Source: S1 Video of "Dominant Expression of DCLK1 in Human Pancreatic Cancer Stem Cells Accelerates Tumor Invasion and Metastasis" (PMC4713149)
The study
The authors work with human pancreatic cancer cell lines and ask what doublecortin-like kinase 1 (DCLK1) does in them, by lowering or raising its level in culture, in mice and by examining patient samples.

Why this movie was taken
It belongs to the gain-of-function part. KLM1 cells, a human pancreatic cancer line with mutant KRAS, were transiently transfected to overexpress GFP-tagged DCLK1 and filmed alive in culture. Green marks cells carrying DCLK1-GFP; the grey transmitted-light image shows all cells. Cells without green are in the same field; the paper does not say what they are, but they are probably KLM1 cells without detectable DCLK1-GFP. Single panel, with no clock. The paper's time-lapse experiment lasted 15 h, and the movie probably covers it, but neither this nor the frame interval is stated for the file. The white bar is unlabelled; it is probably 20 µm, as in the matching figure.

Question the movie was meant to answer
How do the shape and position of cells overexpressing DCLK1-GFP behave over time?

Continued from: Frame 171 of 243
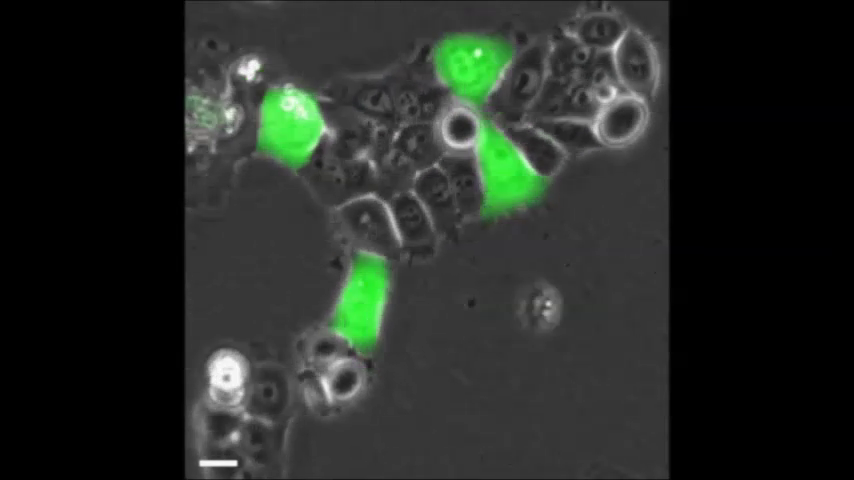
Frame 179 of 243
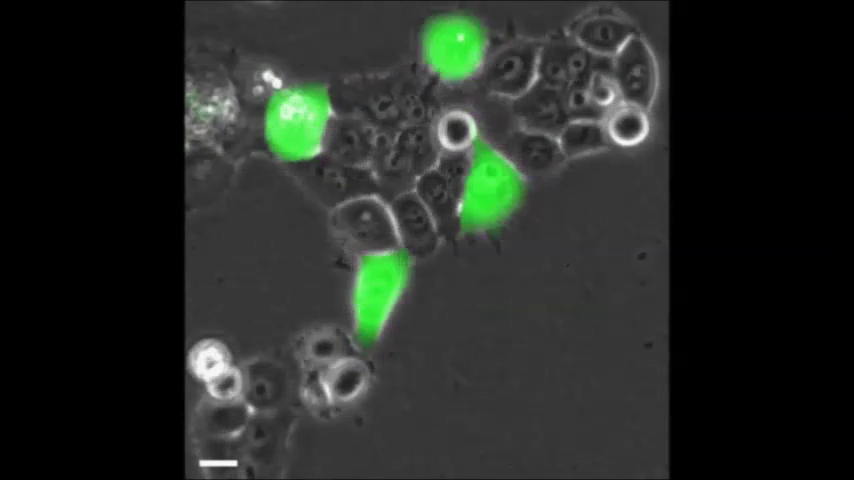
The two DCLK1-GFP cells in the seam separate again. The opposite-rim cell pulls its tip back first, blunts, and then rounds up outside the sheet, while the unlabelled cell beside it takes on a curved free border. The shuttling cell withdraws its point more gradually along the unlabelled sphere as its nucleus-containing body shifts toward the central island. Its bright border with the neighbouring island fades, so it is again exchanging one host for another. This strengthens the view that their tip contacts are transient.

The lower-tip DCLK1-GFP cell moves onto its former host: its front broadens along a sharp border there, while its rear narrows to a tail at the lower island, probably by contraction. The once-rounded cell regains a broader, straight island contact; granules still lie over it, but similar ones sit free beside it, so loosely held remains are at least as likely as uptake.

The seam sphere has not divided, and the neighbouring island's sphere becomes smaller and more evenly haloed, probably completing mitotic rounding. One lower-island globe now has a dark centre, so death is less certain for that one.

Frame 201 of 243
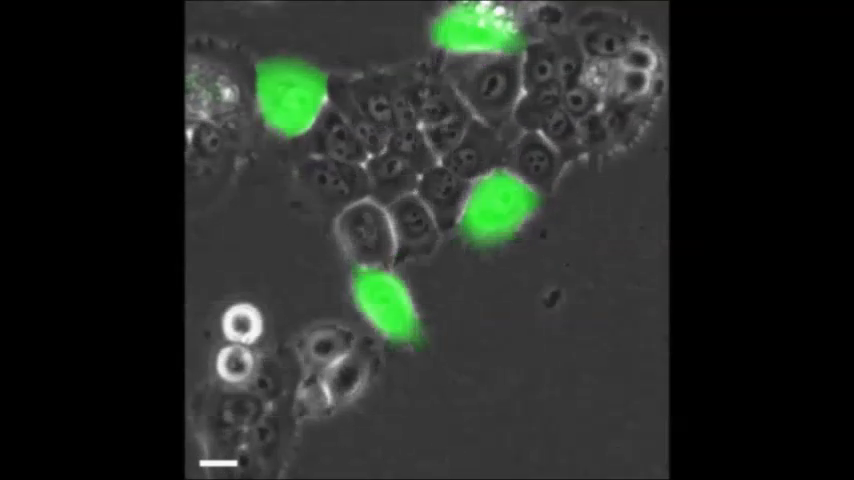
Unlabelled cells consolidate the joined islands by dividing. The seam sphere splits into two smaller spheres, confirming mitosis; these stay rounded for a while, then quickly flatten into the sheet with shared borders. The neighbouring island's sphere also divides, and a rim cell beside it rounds up and divides in turn. Their daughters stay within the island, so mitotic loosening is again followed by re-adhesion.

The DCLK1-GFP cells instead keep repolarising, and none divides here. The shuttling cell withdraws its point, stretches along the neighbouring island, pivots, pushes a point back into the seam, then retracts it into a polygon on the merged margin. The opposite-rim cell ends its rounded phase by extending toward the island and spreading along a straight border. The lower-tip cell repeatedly stretches and shortens, finally turning its free end from the lower island toward open dish.

The granules slide off the once-rounded cell, so they were not engulfed, and a similar cluster comes to lie on the opposite-rim cell. The lower-island globes become similar, evenly haloed spheres, making death less likely.

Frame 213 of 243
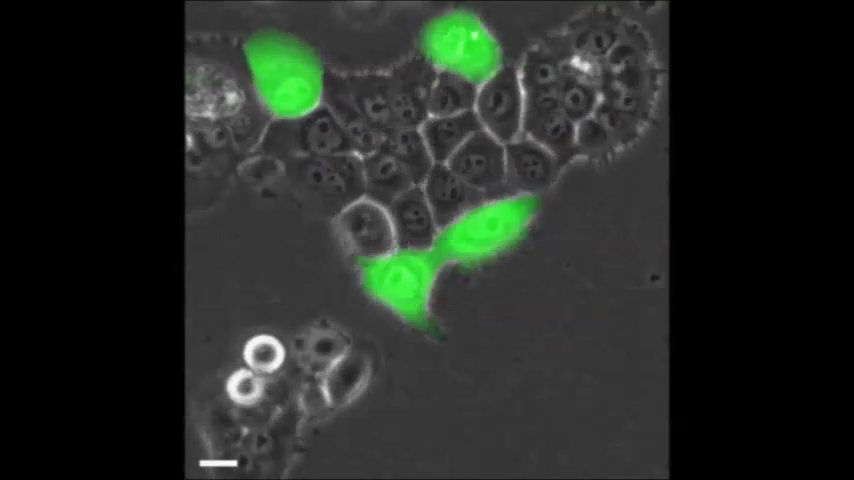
Two DCLK1-GFP cells converge on the merged islands' free margin. The lower-tip cell first broadens against the lower island, reaching back to its former host with a point. It then releases the lower island quickly, shortens toward that host and flattens along its rim until its nucleus shows, leaving a tail over open dish. Adhesion at the new contact followed by rear contraction probably powers this. The shuttling cell gives up its corner between unlabelled neighbours, which meet along straight borders behind it, and elongates along the rim. The two signals now merge, showing contact but not a stable junction.

The opposite-rim cell points toward the neighbouring island, withdraws, and presses a corner between two unlabelled cells. Granules overlying it disappear, fitting loosely held debris. The once-rounded cell stays attached while broadening outward.

Unlabelled cells mostly consolidate: the neighbouring island's last rounded daughters flatten, and the central sheet now meets the outlying flat cell along a thin border just beneath the once-rounded labelled cell. The lower island's paired spheres shift without spreading, so their recovery remains unproven.

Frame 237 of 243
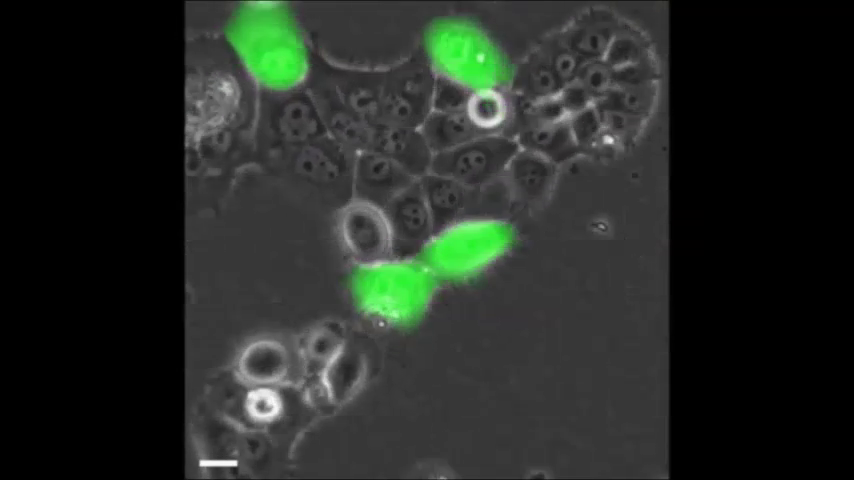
The merged islands keep proliferating while the DCLK1-GFP cells keep trading contacts. One unlabelled cell in the sheet quickly rounds up, pinches into two spheres and begins flattening within it, confirming mitosis. Another, beside the opposite-rim DCLK1-GFP cell, rounds abruptly and stays a single sphere, probably held before anaphase. The labelled cell stretches a tapered end onto that sphere's edge, then shortens, so it probably exploits the space left by rounding.

The shuttling and lower-tip cells separate, supporting the view that their contact was transient. The shuttling cell contracts into a phase-bright block while a thin process from the lower-tip cell still reaches it; after a brief break, both change shape again and touch. The shuttling cell ends farther from the sheet, and unlabelled cells appear to spread thinly behind it.

The once-rounded cell shifts outward, leaving the adjoining island edge drawn into a smooth arc, probably under tension. In the lower island, one paired sphere broadens and loses its bright halo, now favouring recovery for that cell.

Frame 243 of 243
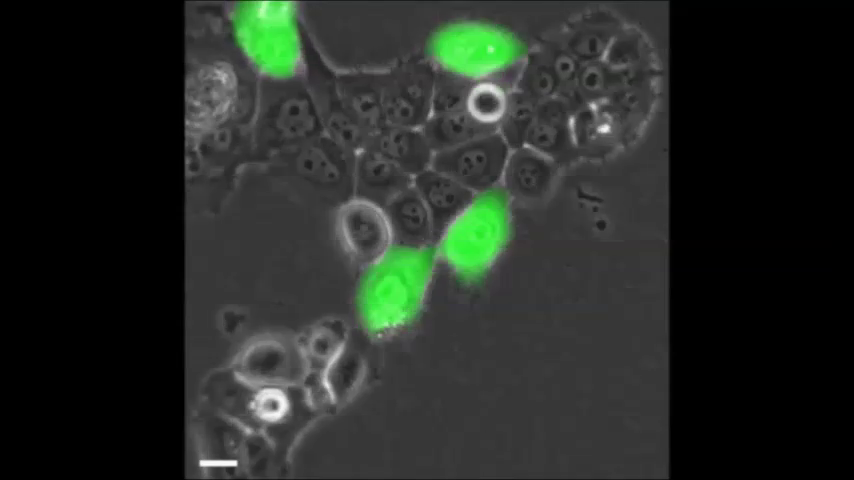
The shuttling DCLK1-GFP cell re-enters the sheet's margin. It first extends a tapered end into the corner between unlabelled neighbours, then shifts its body there and broadens, covering the thin unlabelled margin that had spread behind it. Its link to the lower-tip cell is drawn down to a narrow neck, while that cell pushes its own point toward the sheet. Both nuclei become easier to see, probably because the cells thin as they spread.

The opposite-rim cell withdraws its end from the unlabelled sphere and becomes a lens along the free rim. The sphere remains undivided. Beside the once-rounded cell, the sheet's arc-shaped edge becomes straighter and more angular, supporting tension. In the lower island, one paired sphere spreads further, while the other stays bright and bulges at its edge, leaving its fate unclear.

Across the movie, DCLK1-GFP cells repeatedly polarise, release and reattach, to differing degrees, whereas unlabelled cells mostly reshape or divide in place. This supports a motility effect, but four cells cannot prove DCLK1 caused it.

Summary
KLM1 cells form cohesive epithelial islands whose members adhere along shared borders. Unlabelled cells mostly stayed within these sheets, reshaping, rounding and dividing. Divisions were visible by frames 83, 119, 159, 201 and 237, and most daughters that could be followed re-spread in place. By frame 159, spreading and division had helped join the central and neighbouring islands. Three lower-island cells instead stayed round for about 17 to 22 image updates, then blebbed apart (77, 89); spread or rounded cells later emerged there.

The four DCLK1-GFP cells repeatedly polarised, spread, released contacts and reattached. One let go of its island by frame 11, then shuttled between islands (57, 93, 101, 135). Another moved to the rim, rejoined the sheet by frame 41, passed through it as it closed behind (65–71), and later crossed to the lower island and back (135–213). The initially rounded cell spread only by frame 83. Actin-driven protrusion, adhesion turnover and actomyosin contraction probably power these movements; DCLK1 may modify them through microtubules, which it binds (PMC8352597), but none of this machinery was visible. Times are frame numbers. The file holds only 81 distinct images, so if it spans 15 h, the picture changes about every 11 min.

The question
The movie answers the question clearly as a description, but only partly as a test of DCLK1. DCLK1-GFP cells change shape reversibly between round, tapered, stretched and flat, and they relocate repeatedly. Frames 11, 57, 65–71, 93–101, 135 and 213 show this best. They release contacts but usually reattach, so they do not simply scatter. Up to frame 101, four trackable unlabelled cells covered roughly 0.5 to 2.5 scale-bar lengths, against about 11 for the shuttling cell, 7 for the one that crossed the sheet, 5 for the once-rounded cell and 3 for the opposite-rim cell. The shuttling cell thus stands far apart, while the opposite-rim cell barely exceeds its neighbours. Path and net movement also differ: the once-rounded cell ends farthest from its start (about 4.5 bar lengths), though the sheet may have pushed it.

In other pancreatic cancer cells, DCLK1 overexpression raised invasion more than twofold (PMC6699308). Here, four labelled cells, no GFP-only control, unknown neighbour identity and saturated signal prevent attributing the difference to DCLK1.

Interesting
1. No DCLK1-GFP cell visibly divides, while several unlabelled cells do. High DCLK1 could delay mitosis, or transfection stress or chance could explain it; fluorescent remains (65, 125) suggest that some transfected cells died, and prolonged rounding in unlabelled cells shows that mitotic trouble is not confined to labelled ones. Confidence is high for the observation, low for the cause. Long-term tracking of many cells with a cell-cycle reporter, against GFP-only and kinase-dead DCLK1, would test this.

2. Crossing cells often spread onto a new host before releasing the old one, and neighbouring borders deform reversibly (93–119). This suggests traction through cell contacts. I am fairly confident of the sequence, less so of the force. Traction microscopy, labelled E-cadherin and paxillin, and myosin inhibition would test it.

3. Labelled cells touch and separate repeatedly (159–179, 213–243), while most unlabelled borders last longer. DCLK1 might weaken junction maturation, or mobile cells at free edges may simply meet briefly. Confidence is low. Measuring contact lifetimes and E-cadherin recruitment in labelled–labelled, mixed and unlabelled pairs, with GFP-only controls, would distinguish these.

